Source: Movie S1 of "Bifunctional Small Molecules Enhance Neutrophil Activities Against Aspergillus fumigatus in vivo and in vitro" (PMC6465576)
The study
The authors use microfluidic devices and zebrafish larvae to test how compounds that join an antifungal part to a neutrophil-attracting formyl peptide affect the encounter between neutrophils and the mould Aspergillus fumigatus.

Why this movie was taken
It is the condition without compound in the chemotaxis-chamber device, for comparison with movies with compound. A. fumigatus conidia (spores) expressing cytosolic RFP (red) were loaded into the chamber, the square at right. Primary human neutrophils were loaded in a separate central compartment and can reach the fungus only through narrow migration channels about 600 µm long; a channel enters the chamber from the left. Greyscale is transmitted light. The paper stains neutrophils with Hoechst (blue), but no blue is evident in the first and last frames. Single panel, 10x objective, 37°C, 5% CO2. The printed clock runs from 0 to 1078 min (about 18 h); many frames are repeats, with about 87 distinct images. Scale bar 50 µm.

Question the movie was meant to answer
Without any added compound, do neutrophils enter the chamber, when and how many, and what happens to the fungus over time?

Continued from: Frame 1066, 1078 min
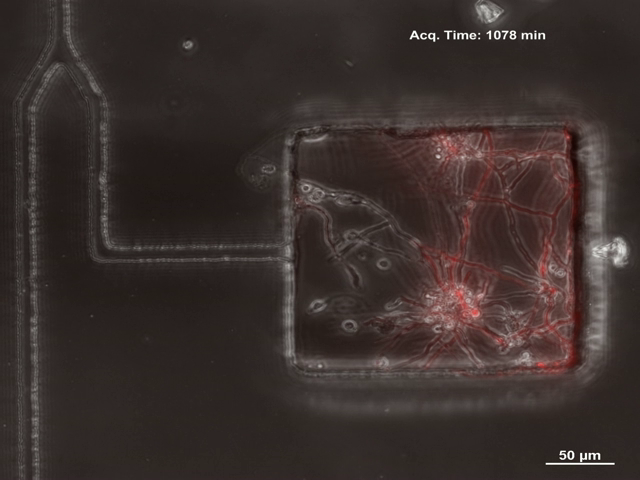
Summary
Neutrophils reach *A. fumigatus* spores through narrow channels, gather them and pack around them; surviving spores escape by growing into filaments too long to engulf. Cells engaged conidia by 15 min, became a flood of about 25–30 by 105 min, and arrived only as stragglers from 118 to 149 min. They swept up most free spores, carried RFP-positive ones, and formed swarms that repeatedly tightened, split and merged, probably through short-range attractants, which were not measured. The fungus seemed contained for hours, but RFP in one depot began to stretch by 463 min and germination was probable by 583 min. It was clear by 703 min, when a filament from the central swarm had grown at about 0.5 µm/min to 75 µm. From about 778 min many hyphae radiated from that swarm, then branched into a mycelium. Many free neutrophils had become rounded and nearly fixed. Small late arrivals, probably from about 763 min, did not stop the network, although one neutrophil wrapped around a tip coincided with a near-stall of about two hours before the hypha grew past it. Neutrophils captured spores without sterilising them; delay of germination was not shown.

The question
Yes, neutrophils enter without added compound. The first engaged conidia by 15 min, roughly 25–30 were inside at 105 min and 30 or slightly more around 254–267 min. Only a few more entered late, probably one around 763 min and several after 868 min. The fungus went from scattered conidia (0 min) to captured spores (164 and 313 min), emerging germ tubes (463–583 min) and a branched mycelium (1078 min). The movie answers entry and fungal outcome clearly for this chamber. It answers numbers partly, since clustering and missing Hoechst signal make counts and identity approximate. It cannot show whether any spores were killed or whether neutrophils delayed growth: without neutrophils, first germ tubes came at 7 h and the last at 18 h in other work [PMC7825634], which overlaps the times here. Nor can it show what a compound changes. Those need neutrophil-free and compound-treated chambers.

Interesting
First, neutrophils may decide where the mycelium starts. Scattered conidia became a few depots, and the brightest clump probably moved about 65 µm overall into the central swarm from which hyphae later radiated. I am fairly sure of the gathering, less sure of individual spore tracks. Frequent imaging with photoconvertible conidia would trace them.

Second, swarm size may affect germination time, but the evidence is mixed. The sparsely attended far-wall carrier lengthened from about 478 min, while the central swarm's main outgrowth came from about 778 min. Yet a depot held by several neutrophils stretched first, by 463 min, the central swarm's first filament also emerged early, and conidia germinate asynchronously even without neutrophils [PMC7825634]. In *Candida* clusters, swarming does delay germination [PMC7184738]. Comparing many depots in 3D, with and without neutrophils or LTB4 signalling, would test it.

Third, a single neutrophil may hold a hyphal tip. Between 748 and 763 min a cell arrived at the entrance-wall hypha and wrapped its tip; growth fell from about 0.2 to 0.03 µm/min until a narrow tip passed the cell by 898 min, and the cell later darkened and broke up. I am fairly sure it was a neutrophil; that it caused the stall is likely but rests on one case. In other work neutrophils pause tips and hyphae respond by making new ones [PMC5261818]. Faster imaging of nuclei and the tip, with many contacted and untouched tips, would test it.

